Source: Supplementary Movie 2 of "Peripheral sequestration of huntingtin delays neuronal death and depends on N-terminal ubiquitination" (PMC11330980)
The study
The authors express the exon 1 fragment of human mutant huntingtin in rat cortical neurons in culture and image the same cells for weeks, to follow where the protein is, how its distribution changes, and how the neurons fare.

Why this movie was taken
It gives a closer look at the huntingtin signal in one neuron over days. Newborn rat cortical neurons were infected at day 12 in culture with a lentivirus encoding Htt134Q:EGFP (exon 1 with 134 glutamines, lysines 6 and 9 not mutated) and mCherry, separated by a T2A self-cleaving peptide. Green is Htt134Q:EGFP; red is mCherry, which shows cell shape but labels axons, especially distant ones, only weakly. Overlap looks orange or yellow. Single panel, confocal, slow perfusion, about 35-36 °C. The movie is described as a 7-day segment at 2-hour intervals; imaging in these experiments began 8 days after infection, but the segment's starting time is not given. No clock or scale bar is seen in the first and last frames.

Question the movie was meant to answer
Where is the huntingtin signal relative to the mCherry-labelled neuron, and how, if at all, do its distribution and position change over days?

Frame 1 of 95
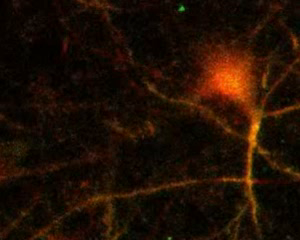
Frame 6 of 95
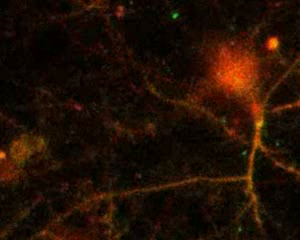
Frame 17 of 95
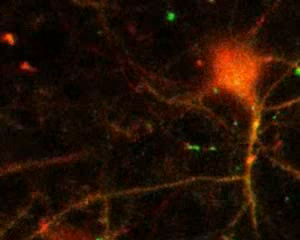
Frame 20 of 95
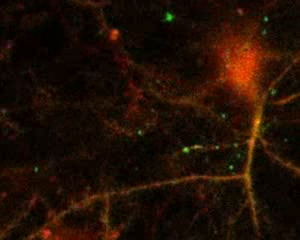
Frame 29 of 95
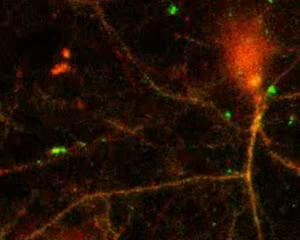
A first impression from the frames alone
Compact huntingtin accumulates outside the filled profile while the soma and dendrites, rich in soluble fragment, form no dominant inclusion. Seen: diffuse EGFP persists in the soma and dendrites for the whole segment, while compact mCherry-free bodies rise from two or three to about seven to eleven elsewhere. Simple concentration-driven nucleation would predict inclusions first where most fragment is present. Inference: axons may favour nucleation, clear aggregates less well, or receive already assembled material; the bodies could equally come from other infected neurons. The spatial separation is striking, but origin is unseen.

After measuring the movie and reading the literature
Huntingtin clumps gather mostly beside the cell body
Over about a week, clumps of mutant huntingtin become more numerous mostly beside one neuron's body and dendrites, with no large lasting clump inside the cell body; the source paper reports this across almost 700 clumps and assigns most of them to axons.

What cannot be run comes first: the claim that compact huntingtin belongs to axons, and to this neuron, needs an axon marker and cell-of-origin labelling, which this two-colour movie lacks. What went against it follows. Of 201 linked tracks, 27 (13%) lie over the filled profile, which occupies 14% of the image, so 2D placement is near chance. Spots are also harder to detect over red. And one body sits on the soma/trunk junction for 22 frames, 59 to 80, before it is gone at 81; whether it is in the dendrite base or in an axon across it is unseen. I had earlier misread it as a clipped neighbour.

What is seen, in one field: green-dominant bodies rise from one to three per frame to seven to twelve, with most of the rise outside the profile over by about frame 24. Most tracks, 172 of 201, and 10 of 13 long ones, lie outside the profile. No large inclusion forms in the soma body. I tested this by implanting spots there: all of amplitude 100 or more were recovered, but only 18% at amplitude 60, so faint ones could be missed, and small brief puncta do overlie the soma late. Diffuse green persists, but its ratio to red falls in soma and dendrites.

In the one other movie, outside spots rise from 1 to 12-24 with none or one on the soma, while somatic green collapses.

The best explanation is the authors'. They state that few if any aggregates form in cell bodies and nuclei and that most lie outside the labelled tree, and they assign most of almost 700 to axons by following each through time and depth. Neurofilament staining agrees for about 83% of 380. An impermeable-ligand test places aggregates inside cells.

The concentration argument is also theirs: the Discussion finds it somewhat puzzling that aggregates appear first in remote axons, and suggests confined volume and transport-driven mixing. That cause is untested, as are poor clearance, delivery, and foreign axons. It is not a fixed rule for somata: unperfused cultures show dendritic and nuclear aggregates, and K>R neurons show nuclear ones. PC12 cells show the opposite order, inclusion first and neuritic fibrils later.

The bodies are real and mostly outside the filled cell, but the pattern and its puzzle are central to the source paper. I leave nothing as new and score it low.

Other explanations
1. Axons of other infected neurons: about 50% for some or most bodies here, compatible with the best explanation; it removes the within-cell concentration argument. Needs sparse labelling or photoconversion; cannot be run on these files.
2. Assembly elsewhere, then delivery: mobility is reported and visible, but 9 of 13 long tracks merely start outside the mask and birth sites are unresolved at 2 h; about 25%, compatible.
3. Random 2D overlay of an axon mesh on the cell: fits 13% of tracks over 14% of area; likely, and it means the 'spatial separation' is largely what a field-wide axonal population would give. Not distinguishable from true absence of aggregates in dendrites.
4. Hidden somatic aggregates: faint ones possible (18% recovery at amplitude 60), a large one unlikely (about 10%). z-stack not available; Methods say 12 planes, 0.8 um apart.
5. Extracellular debris or glial material: about 5%; Supplementary Fig. 3 counts against it.
6. Somata cannot form inclusions: rejected as a rule by unperfused cultures and K>R neurons.

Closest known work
PMC11330980 (source, opened): same observation, same puzzle, larger sample; it stresses decline of cytosolic mHtt where the reader stressed persistence. Nothing is left as new.
PMC4785097 (passages opened): in PC12 cells fibrils appear in cytosol and neuritic processes only after a prominent inclusion has grown, the opposite order in another cell type.
PMC9901570 (opened for 'neuropil' and 'axon', no match): not informative.
Postmortem papers with mostly neuropil aggregates are known only through the source paper (refs 22, 23); not opened.

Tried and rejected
First detector counted dendrite texture as bodies (5.9 'filled' per frame at the start): replaced. First attempt gave no output. My earlier reading that the (101,266) spot was a neighbour clipped by the mask was wrong: it sits on the soma/trunk junction for 22 frames. Active exclusion from the filled profile: not supported by 13% of tracks over 14% of area. Large somatic inclusion: not found, with a positive control. Steady week-long rise outside the profile: rejected, mostly over by about frame 24. Late somatic onset from small puncta in frames 76-92: brief, 2D only, not claimed.

